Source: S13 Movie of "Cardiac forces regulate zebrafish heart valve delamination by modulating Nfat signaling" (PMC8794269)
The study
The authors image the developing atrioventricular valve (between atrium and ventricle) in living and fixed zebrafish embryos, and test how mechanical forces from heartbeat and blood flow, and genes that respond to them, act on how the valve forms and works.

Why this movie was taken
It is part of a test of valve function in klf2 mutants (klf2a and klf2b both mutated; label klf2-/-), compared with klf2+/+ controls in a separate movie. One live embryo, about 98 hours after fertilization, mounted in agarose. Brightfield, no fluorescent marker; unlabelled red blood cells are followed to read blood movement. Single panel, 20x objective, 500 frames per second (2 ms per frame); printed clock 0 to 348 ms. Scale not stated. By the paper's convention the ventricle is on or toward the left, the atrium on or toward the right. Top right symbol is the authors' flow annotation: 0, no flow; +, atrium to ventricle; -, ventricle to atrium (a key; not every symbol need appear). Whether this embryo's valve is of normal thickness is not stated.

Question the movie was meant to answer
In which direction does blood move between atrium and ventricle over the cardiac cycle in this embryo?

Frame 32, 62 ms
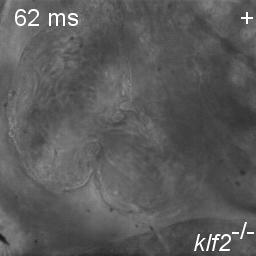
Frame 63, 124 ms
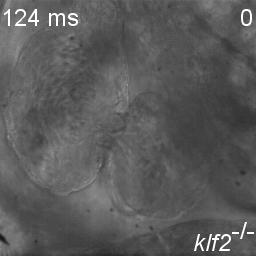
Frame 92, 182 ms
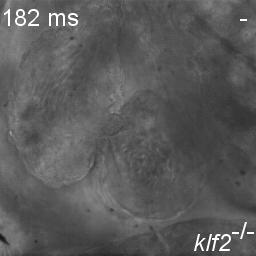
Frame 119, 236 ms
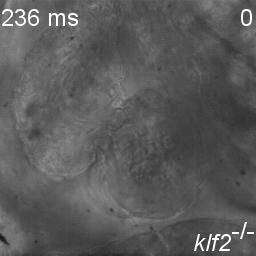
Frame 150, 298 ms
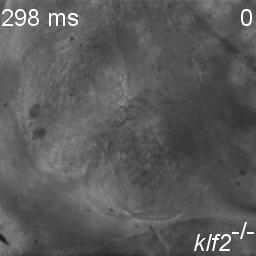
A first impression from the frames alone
One valve lobe loses its outline during the marked leak while the other stays compact. Seen: two rounded lobes flank the passage at about 58-98 ms. The lobe beside the cleft becomes a flattened, banded patch by about 128 ms. It cannot be picked out as a discrete body for most of the marked backflow (about 148-204 ms). An arch-shaped outline returns there by about 258 ms. The opposite lobe stays recognisable throughout. Inference: the two valve sides may behave differently under load, with one flattened, folded or carried out of plane, which would make it a candidate leak site. The notes treat the closed tissue as a single cluster. Depth shift could also explain the loss, so this remains a hypothesis.

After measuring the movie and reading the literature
Squeezed valve lobe blurs as valve closes
In the one heartbeat filmed from one leaky mutant fish, the lower valve lobe loses its round outline after the valve shuts and later regains it, but it does not disappear, its neighbour also blurs during the leak, and whether blood leaks past it could not be shown.

What fails or is missing comes first. This is one beat in one embryo. The single matched klf2+/+ movie does not resolve the lower lobe, so whether the change belongs to mutants or to leaky valves is untested. Depth was not imaged. An attempt to count merging of the two lobes in two labelled hearts did not confirm what the eye sees.

What is seen: two round masses flank the open canal. After the valve shuts, the one beside the cleft narrows to a wedge with streaks on its atrial side, and an arch-shaped outline returns at about f123-143; the other lobe keeps a visible edge. The first reader was right about that.

Two parts of the description need narrowing. The lobe does not vanish: stepwise tracking keeps a higher match (lowest r 0.83) than blood-filled positions (median 0.61 and 0.59), although the round-trip error of 2 px is no better evidence, since blood positions return within about 3-4 px. And during the marked backflow both lobes fade to the same fine-detail level by f88-93. They differ mainly at f103-123, after the mark has ended at f103. The fading also starts before the mark. The change therefore follows closure better than it follows leakage.

The likeliest cause, inferred, is squeezing of the inferior cushion against the superior leaflet, perhaps with tilt out of plane. A contact line lies between them, and by eye similar squeezing occurs in 2 of 3 other movies, a sham-operated and a gata1 mutant heart. The paper itself refers to frames when valve cells are least compressed.

The leak-site idea is neither shown nor excluded. Motion in the gap is raised in 20 of 38 marked backflow frames, the last at f86. A weak drift toward the atrium at f66-76 is also present earlier, when flow is marked zero, so it may be tissue. At f86-103, still marked '-', no coherent motion is measured; but the same test is also unreadable in part of forward flow (f30-44), so absence is not proof.

The paper reports the backflow, and suggests abnormal inferior valves as a cause in mutants with normal superior valves. Its S15 figure shows stopped superior valves and flow bars, not lobe motion; the printed marks match bar J''' rather than the captioned J''. The literature passages read did not give leaflet-by-leaflet shape in backflow. What remains new is small: one lobe's outline over one beat. Interest is low until both leaflets are imaged in volume.

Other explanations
1) Rotation or movement partly out of plane, about 0.25. For: one focal plane, contrast falls in both lobes. Against: no global defocus; moderate tracking r. Needs volume imaging; cannot be run here.
2) Edge masked by red cells or atrial-wall folds, about 0.12 as sole cause (a likely contributor). For: streaks move with the atrial side. Against: lobe region quiet at f84-114 (rms 8.9-12.1 vs upper lobe 10.4-11.8).
3) Inferior lobe gives way and is the leak site, about 0.08. For: backflow is marked; the authors suspect inferior valves in mutants with normal superior ones; gap motion exceeds 1.2x the upper lobe in 20 of 38 '-' frames, last at f86, with a weak atrium-ward shift of about 0.5 px per frame at f66-76 (r 0.35). Against: the same shift is present, with higher r (0.56), at f46-65 when flow is marked 0, so it may be tissue; at f86-103, still '-', no coherent motion is measured (r 0.08), and no cell was seen crossing after about f82. Forward-flow check: the gap shifts toward the ventricle at f14-30 (r 0.47 and 0.23), but at f30-44, still '+', it is also unreadable (r 0.14), so a low r cannot prove absence of flow. An early leak through the gap is NOT excluded.
4) Duplicate frames or flicker: none found and brightness normalised.

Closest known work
Nearest: PMC8794269 (opened, source). Same movie and backflow, inferior-valve suggestion and valve-cell compression; left as new is only the description of one lobe's outline over one beat.
PMC4894956 (opened, passages): abnormal blocky or thick valves with reversing flow after fn1b loss; no per-leaflet shape in backflow.
PMC2773122 (opened, passages): klf2a, reversing flow and leaflet formation; no lobe-shape timing.
PMC9839778 (opened, passages): klf2a;klf2b and pkd/piezo mutants with more retrograde flow and short superior leaflets; inferior lobe not addressed.
PMC6831700 (opened, passages): valve ablation raises retrograde flow; no leaflet shape over the beat.
PMC13025464 (opened, review passages): inferior valve is still a cushion at 80 hpf and a leaflet by 144 hpf, which fits a soft lobe at 98 hpf.

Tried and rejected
Ring fit saturated by a clipping error; discarded for the arch score, itself imperfect. Fixed templates fail for both lobes. Forward-backward return is not discriminating against blood-filled positions. Fixed-patch contrast is not comparable across movies. Kymographs gave no clean backward cell track. Body counting in S6 and S9 did not confirm merging. Gap velocity is ambiguous in early backflow and unreadable at f30-44 as well as f86-103. Not possible here: volume imaging, other klf2 mutants, a readable klf2+/+ inferior lobe.

